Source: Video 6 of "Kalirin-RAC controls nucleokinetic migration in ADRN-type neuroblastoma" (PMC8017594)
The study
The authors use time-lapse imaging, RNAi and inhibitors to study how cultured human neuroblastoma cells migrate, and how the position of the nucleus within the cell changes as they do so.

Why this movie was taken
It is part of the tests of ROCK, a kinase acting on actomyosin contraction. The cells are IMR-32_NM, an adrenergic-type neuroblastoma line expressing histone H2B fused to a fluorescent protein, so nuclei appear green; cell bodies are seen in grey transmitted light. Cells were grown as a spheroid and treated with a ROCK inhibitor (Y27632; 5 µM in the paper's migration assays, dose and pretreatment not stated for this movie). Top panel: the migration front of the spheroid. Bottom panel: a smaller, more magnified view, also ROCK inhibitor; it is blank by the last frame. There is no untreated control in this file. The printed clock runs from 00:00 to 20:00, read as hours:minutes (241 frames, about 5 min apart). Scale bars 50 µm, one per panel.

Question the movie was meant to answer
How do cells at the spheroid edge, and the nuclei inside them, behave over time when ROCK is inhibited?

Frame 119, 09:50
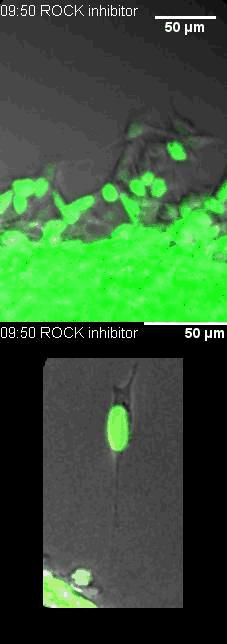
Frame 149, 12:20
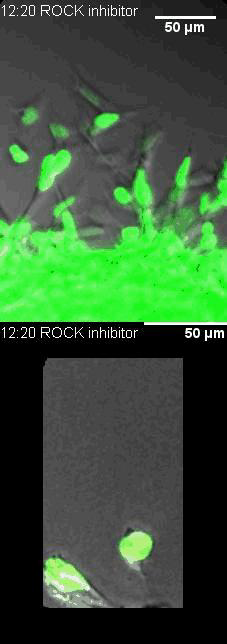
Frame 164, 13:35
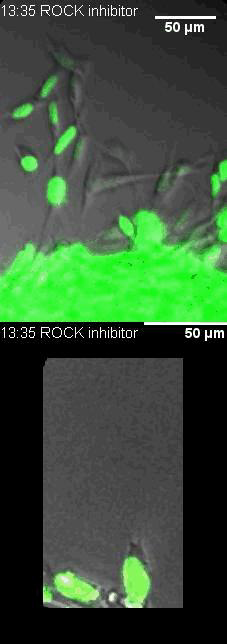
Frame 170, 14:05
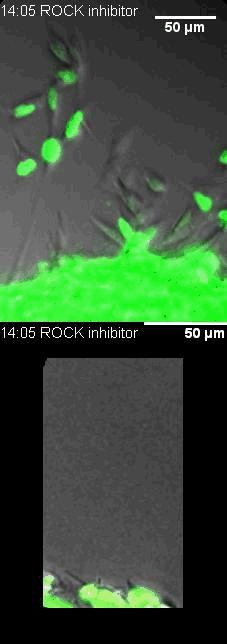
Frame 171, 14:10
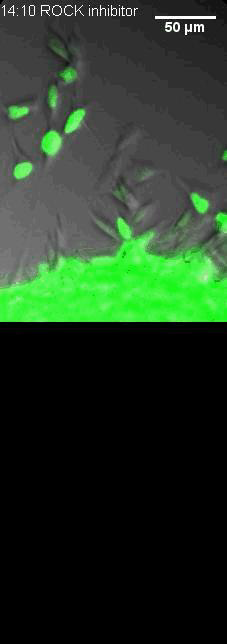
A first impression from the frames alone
The trailing process seems to re-extend toward the spheroid as the nucleus slides back, so the cell may have two competing fronts. Seen: at 10:50 the visible tail ends in a small foot not far behind the nucleus. By 11:25 the nucleus has slid back and the visible tail end also lies roughly 25 µm nearer the spheroid, while the outward process still reaches as far ahead. The process behind the nucleus is now broader. At 12:00 the tail end is about where it was at 11:25, although the nucleus has gone forward again. By 12:20 the rounded cell sits near that rear point. My notes treated the tail as a passive anchor on a fixed-length cell. Inference: the rear may become protrusive, making the cell briefly bipolar, with the nucleus moving between two fronts until one lets go. Established in other cells: lowering ROCK activity can permit several competing protrusions. Main alternative: a swelling moves along a thin tether that was always there. The rounded cell's rear lies slightly beyond the 12:00 foot, which leaves room for such an unseen tether.

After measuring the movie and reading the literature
Cell tail lengthens before the nucleus slides back
In one neuroblastoma cell treated with a ROCK inhibitor, the visible tail shortened and then lengthened toward the spheroid just before the nucleus slid back, but a thin thread may have been there all along, and cells without the drug also reverse.

Two things could not be tested here: whether the tail actively protrudes, which needs a membrane and actin label, and whether ROCK inhibition matters, which needs matched magnified controls. What follows is one cell.

Its visible tail does lengthen again toward the spheroid, and before the nucleus follows. As the nucleus jumped forward at frames 125-128 the tail end withdrew to about row 88; it then advanced to row 140 by frame 131 while the nuclear centre moved only from 32 to 35. The nucleus reversed from frames 131-132, reaching row 104. The outward process stayed extended, so for about 40 minutes the cell was held at two ends. The nucleus then went forward while the rear foot stayed near row 160-174, and at frames 146-147 the front gave way. Tail-first order was seen in 1 of the cell's 2 large backward movements; before the second, the rear was already out. The reader's 25 µm shift is nearer 17 µm, because the lower scale bar is probably clipped.

Is this protrusion? The nucleus was nearly still, so it did not push the tail out, and at frames 130-132 an off-axis foot and a branch resemble a searching tip. Against this, a faint thread lies on nearly the same axis before the episode and, clearly above noise, beyond the tip at frames 138-139. The tail end was already at row 151 at frame 124, and in frames 119-125 the measure swung by up to 38 px between frames without any reversal. Refilling of an old thread remains a near-equal rival.

Nothing ties it to ROCK. A KALRN-siRNA cell in Video 7 pulls back along its tether, column 275 at frame 136 to 208 at frame 163, and keeps its old front as a thin process before losing it; the marked untreated cell in Video 1 turns back from row 151 to 115 over frames 38-45. These two were picked by eye, so they show only that reversal occurs without the drug; their tail timing was not measured. Video 5 is too coarse.

The source paper shows this cell in Figure 4G, with unexplained arrowheads in line with the tail, and says ROCK-inhibited cells failed to detach. The nearest paper opened reports Schwann cells whose tail becomes the new front, in controls too, and a Y-27632 gradient did not raise it; ROCK inhibition makes other cells multi-polar. What is left as new is a timing detail in one cell.

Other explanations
1. Refilling of a tether that was always there (about 0.4). For: line before the episode (f126-127) and beyond the tip (f138-139); tail end at 151 at f124. Against: off-axis foot and branch at f130-132. Continuity is at noise level in most frames, so it is not excluded.
2. Focus, contrast, drift or splice (about 0.1). For: the tail measure swings up to 38 px in f119-125. Against: f128-132 is an ordered run visible by eye as a thick process; debris keeps its row; no frame jump at f128-132.
3. Passive stretching by the moving nucleus. Less than 0.05 for f128-131, when the nucleus was nearly still; fits f141-145, when it moved away from a fixed rear foot.
4. Ordinary reversal of a bipolar neuroblast-like cell, independent of ROCK (about 0.8; compatible with the best explanation). For: 2 of 2 inhibitor-free cells followed reverse, though chosen because they do. Whether their tails grew first was not measured.

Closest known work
Nearest: PMC3522601 (opened at passages), cultured Schwann cells. Mostly bipolar; in some, the original trailing tail becomes a new leading process: soma reversal in 12.5% of 16 DMSO controls, 74% of 19 under frontal ML-7, 85% of 20 under BDM. Same: bipolar cell, tail taking over, soma reversing. Differs: cell type; a frontal Y-27632 gradient did not raise reversal (6.7% of 15), which speaks against a ROCK cause here, though a local gradient is not bath treatment.
PMC7380942 (opened at passages), MDA-MB-231: Y-27632 gives multi-polar cells with several Rac1 centres. Same drug and idea; no shuttling nucleus in the passages read.
PMC5498622 (search result only): front-to-rear myosin II difference in olfactory ensheathing cells.
PMC8017594 (source, opened): Fig 4G contains the cell.
Left as new: only the timing in this one cell, tail lengthening up to 15 min before nuclear reversal.

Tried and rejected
A minimal-path test for a continuous thread to the spheroid failed: paths jumped to debris and halo at low rows; windowed line averages with an empty-column null replaced it, and these leave most frames at noise. Threshold tracking of debris merged blobs and gave no drift trace; debris was read by eye from a check. The automatic tail end at f146 is wrong. Video 5's ROCK panel is too coarse for tails. Distances from the printed lower bar as 83 px were rejected, because the bar is probably clipped. Call allowance was spent before Fig S9 could be viewed.

